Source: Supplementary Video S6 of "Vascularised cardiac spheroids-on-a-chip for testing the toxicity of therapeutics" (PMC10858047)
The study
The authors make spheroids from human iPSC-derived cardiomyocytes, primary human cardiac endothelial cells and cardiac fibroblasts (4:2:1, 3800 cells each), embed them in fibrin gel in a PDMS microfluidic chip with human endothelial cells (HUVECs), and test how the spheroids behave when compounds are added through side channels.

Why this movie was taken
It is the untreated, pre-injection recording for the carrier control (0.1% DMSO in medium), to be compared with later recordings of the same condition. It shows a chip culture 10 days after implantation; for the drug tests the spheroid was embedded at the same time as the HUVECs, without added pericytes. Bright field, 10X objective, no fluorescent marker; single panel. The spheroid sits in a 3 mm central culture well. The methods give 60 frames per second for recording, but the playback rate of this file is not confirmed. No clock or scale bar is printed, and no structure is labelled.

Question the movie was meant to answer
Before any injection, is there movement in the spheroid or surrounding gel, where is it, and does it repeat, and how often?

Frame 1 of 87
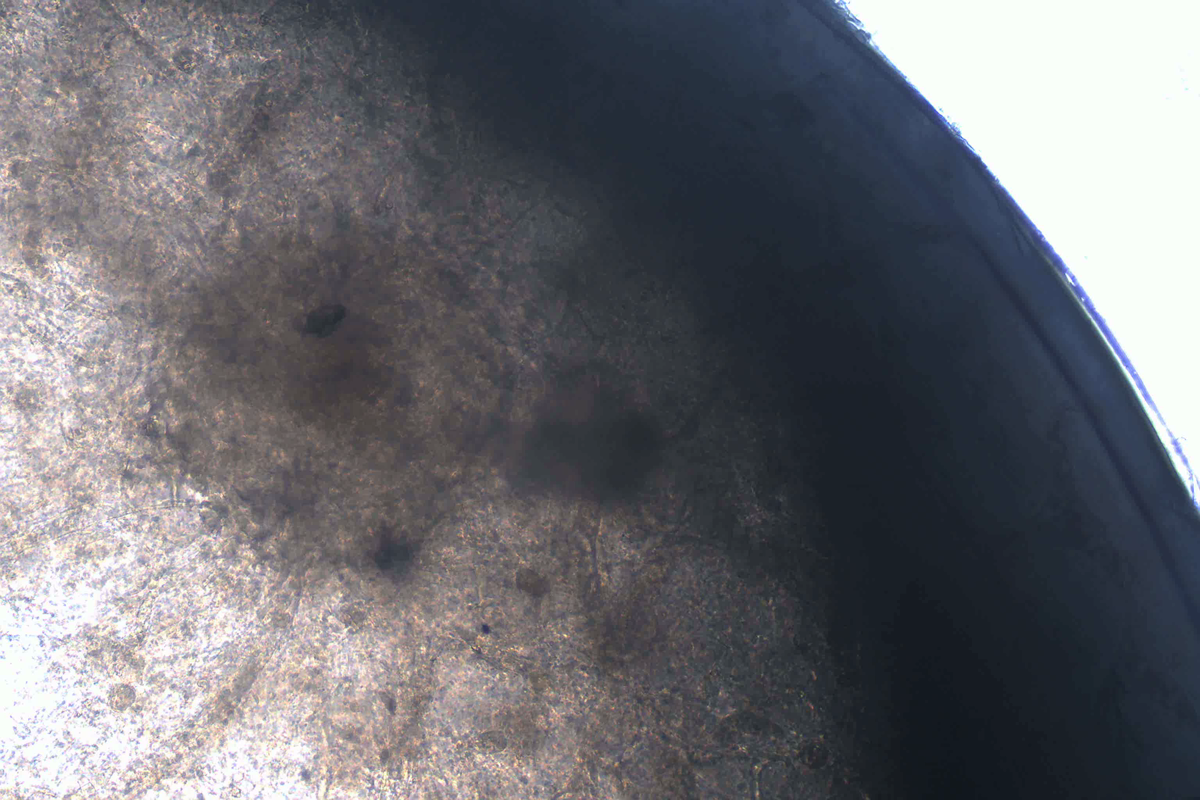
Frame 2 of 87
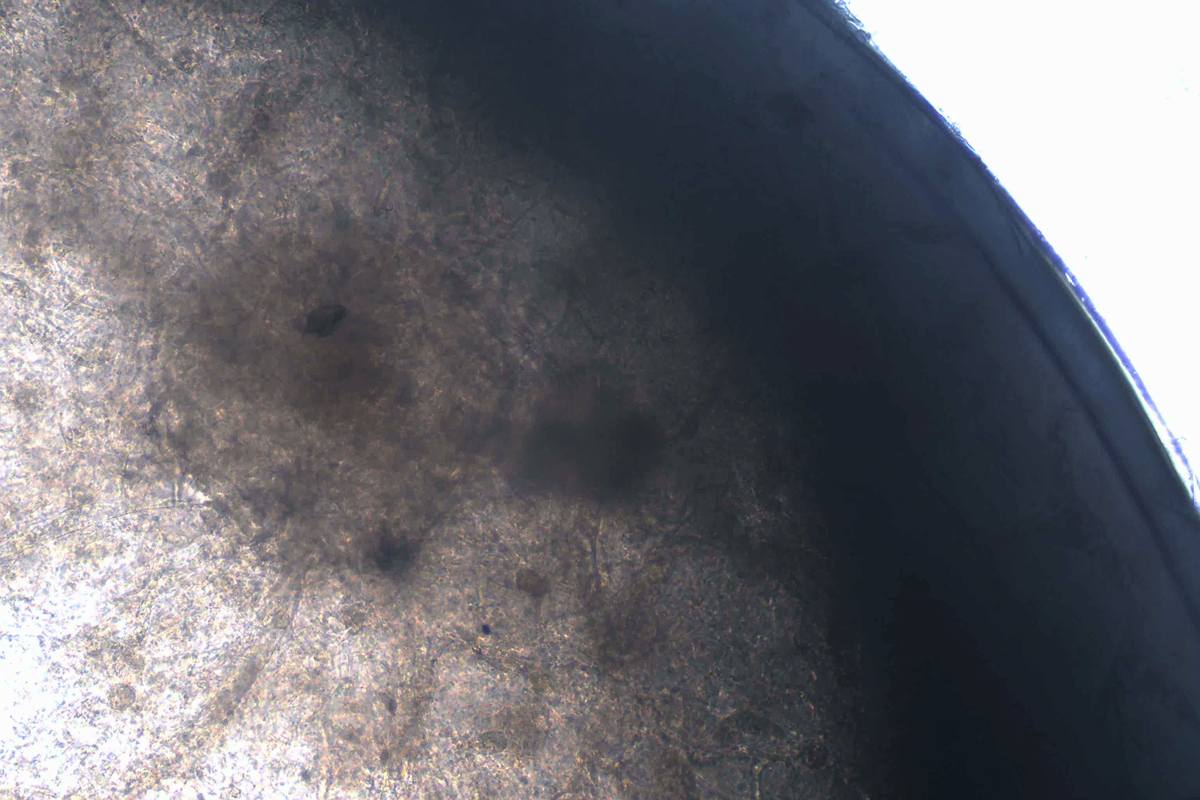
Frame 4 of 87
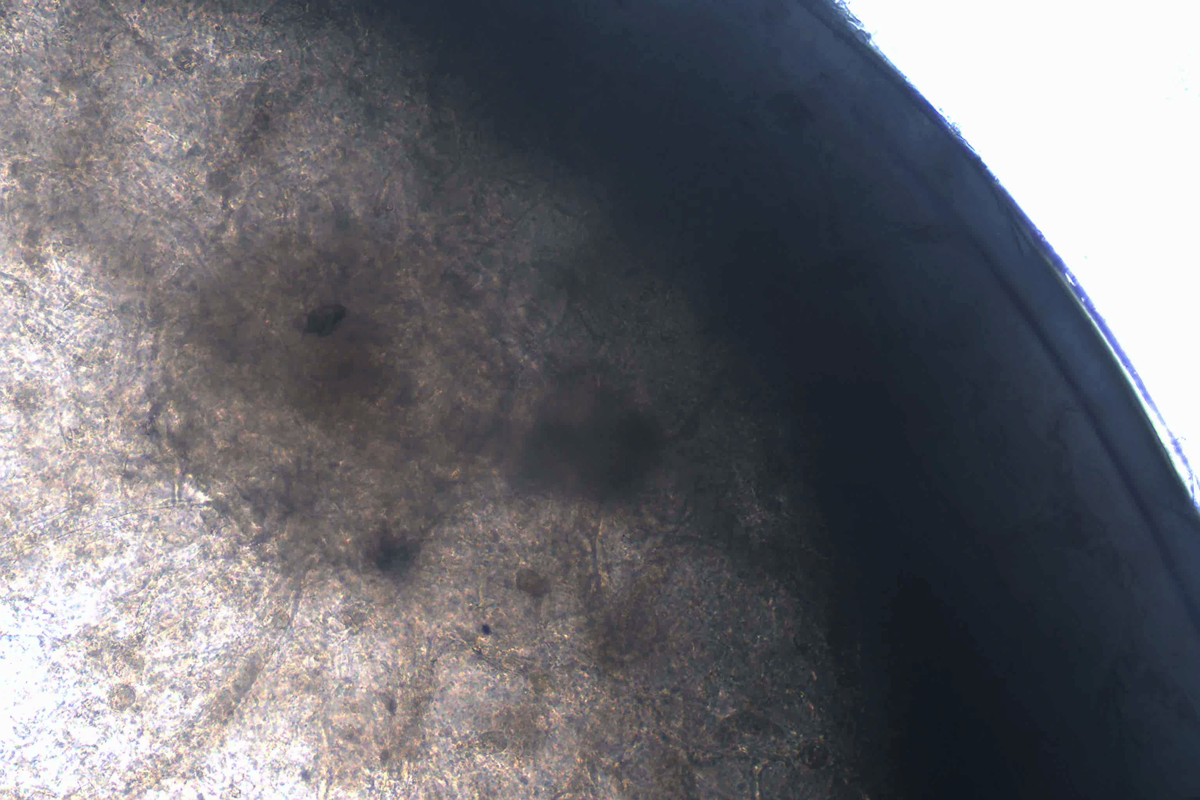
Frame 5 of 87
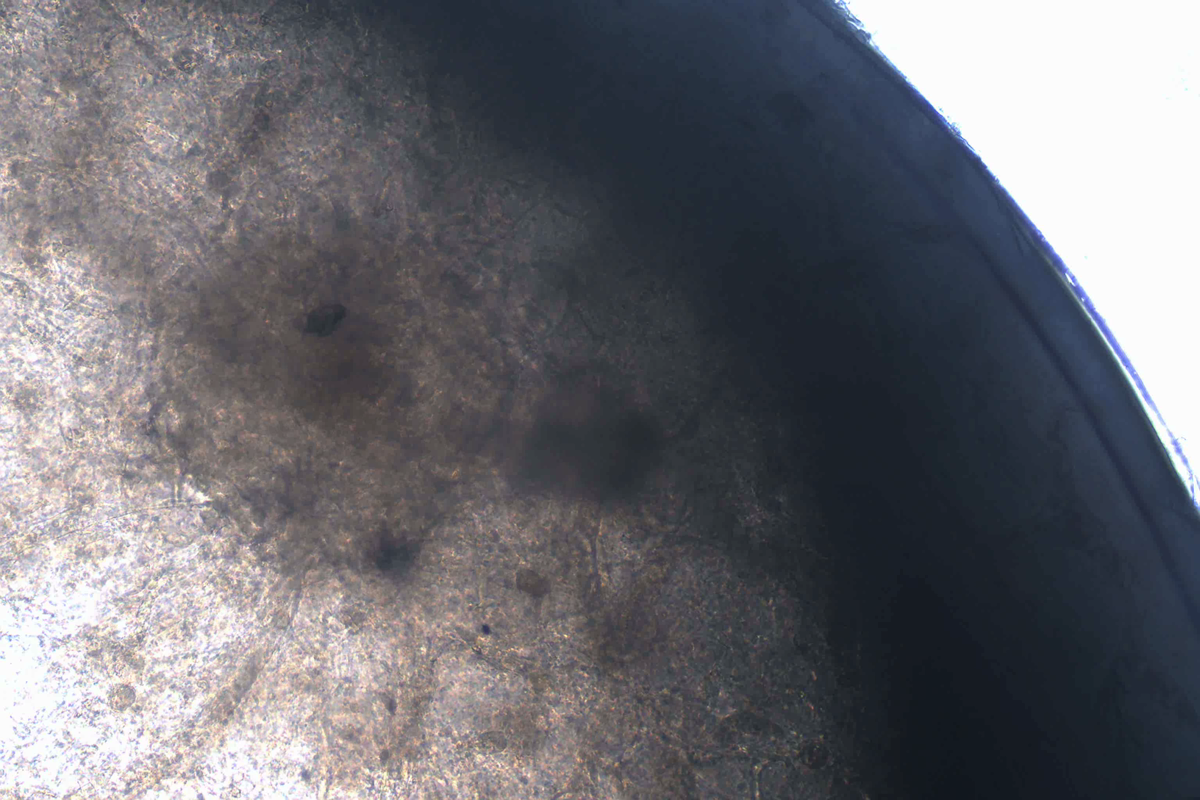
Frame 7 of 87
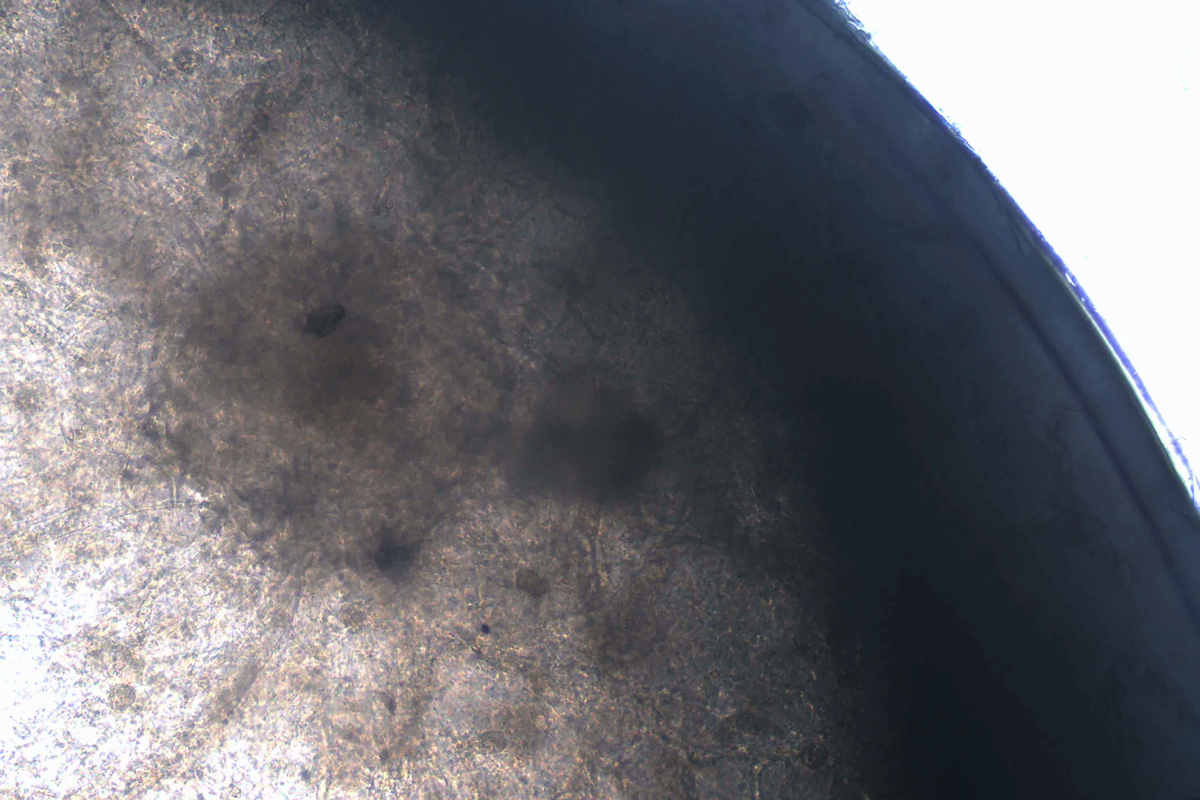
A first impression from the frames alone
The pull converges on the outer flank, not on the dark centre of the spheroid. Seen: in each beat, gel moves in while flank tissue moves out to meet it, and the bright gap between border strands narrows; the kymograph steps are strongest there. The dark centre barely moves. Inference: a uniformly contracting ball should pull toward its own middle. An off-centre convergence suggests that the working muscle is concentrated in the flank, perhaps because cardiomyocytes spread there or survive better near medium and gel, or that the flank is softer. The thickest, darkest region may therefore not be the motor. Any whole-spheroid drug readout would then report mainly this sector. Focus differences could contribute.

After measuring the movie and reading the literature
Beating heart spheroid shortens mainly at one edge
In one gel-embedded ball of human heart cells, each measured beat drew the surrounding gel in while tissue on the lower-left side moved out to meet it, so the visible shortening lay along that edge and the middle widened slightly; why is untested.

What is missing comes first. No stain or focal series exists for this chip, and the suspension control did not come out clean. The muscle-location claim is therefore untested.

Before DMSO, the spheroid and gel beat regularly, about once per six file frames. The first reader reported that the pull converges on the outer flank, with a nearly still dark centre. I tracked each beat from relaxed to contracted, using relaxed frames on either side to cancel drift.

On the left and lower sides the claim holds. Gel moves in by about 0.5-1.0 pixel while spheroid tissue moves out by about 0.4-1.1 pixel, and the sign changes near the visible border. Convergence was strongest at the same lower-left spot in 13 of 13 beats. In-plane shortening peaks in the border band at about 1.1%, and the core widens slightly in 8 of 8 beats measured. A synthetic shift, the static wall and relaxed pairs argue against tracker error.

Some measurements cut against the reader. The brown core moves almost 1 pixel, about half the flank's motion; only the small dark clump is nearly still. The gel as a whole aims near the spheroid's middle. Wall-side tissue moves inward, so the pattern is a one-sided arc plus a shift.

The flank pattern returns in both later recordings of the same spheroid, but the trackable core shrinks in one and widens in the other. It is not seen in a second day-10 chip and is weak in a 25-day chip: 1 of 3 device spheroids. The suspended spheroid also shows a widening core in 4 of 4 beats, though it shifts bodily by about 3 pixels. That weakens any explanation specific to embedded spheroids and favours a depth or bulging effect; sharpness loss during contraction points the same way.

The source figures offer a clue its text does not discuss. In other device spheroids, troponin forms a spiky bright rim around a dim middle, while suspension spheroids stain more evenly. A rim of outward-pointing muscle could draw gel in and stretch the core. But projections of thick tissue can look hollow, and alpha-actinin and the drug-test troponin panels are less hollow. Uneven tethering near the wall also fits.

The paper counts beats by eye and, in the text read, maps no motion. The opposed motion is real in one spheroid. A contractile rim remains the leading candidate at about 40%, with depth effects and uneven tethering close behind. A focal series with troponin and viability stains on the same chip, repeated across chips, would decide.

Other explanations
1. Depth effect (about 30%): tissue bulges sideways, or tilts, while it shortens out of plane, or tracked texture lies in another plane. For: sharpness falls to 0.80-0.85 at flank and core; core widening also in suspension S9, 4 of 4 beats. Against: the same flank flips in S7 and S8 at different apparent focus, though focus was not controlled.
2. Asymmetric attachment or stiffness with evenly spread muscle (about 25%). For: wall-side tissue moves inward and the core shifts down-left by about 0.8 px; S12 is more symmetric. Against: a rigid shift alone gives no divergence, and the core widens in 8 of 8 beats.
3. Pure artefact from drift, compression or tracker bias (about 5%). Against: synthetic test, static wall, low null, 9 of 9 settings, 13 of 13 beats. An independent phase-correlation check failed to run.
4. Uniform contraction toward the middle in this plane: conflicts with outward interior motion on the left and lower sides, although far-field pull aims near the centre.

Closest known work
Nearest paper opened: PMC10858047 (the source). Same: chips, movies, and device spheroids with a troponin-bright rim in its figures. Different: no motion map. What is left as new is only the beat-by-beat map in one spheroid, with opposed motion at one flank.

Not opened, abstract openings from search only (so leads, not tests): PMC10865285, large cardiac spheroids that self-induce an ischaemic core; PMC7033479, cardiomyocyte/fibroblast spheroids with confocal and video motion analysis; PMC10362508, vascularised cardiac microtissue in fibrin on a chip; PMC5618030, optical tracking of cardiac organoid beating; PMC12895230, local contractile stress mapping in a heart chip.

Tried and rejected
S9 in suspension as a uniform-contraction control: it did not come out clean, showing core widening and edge convergence like the main movie, with a large body shift. I first set this aside as uninformative; it must count against the rim-motor reading. Core divergence in S7, S8 and S12: weak evidence, only 13%, 24% and 10% of the core trackable, and of mixed sign. Real-time beat rate: not given, playback rate unconfirmed. Phase-correlation cross-check: failed on a software argument, not rerun. The last two paper reads were refused, so no literature paper other than the source was opened.

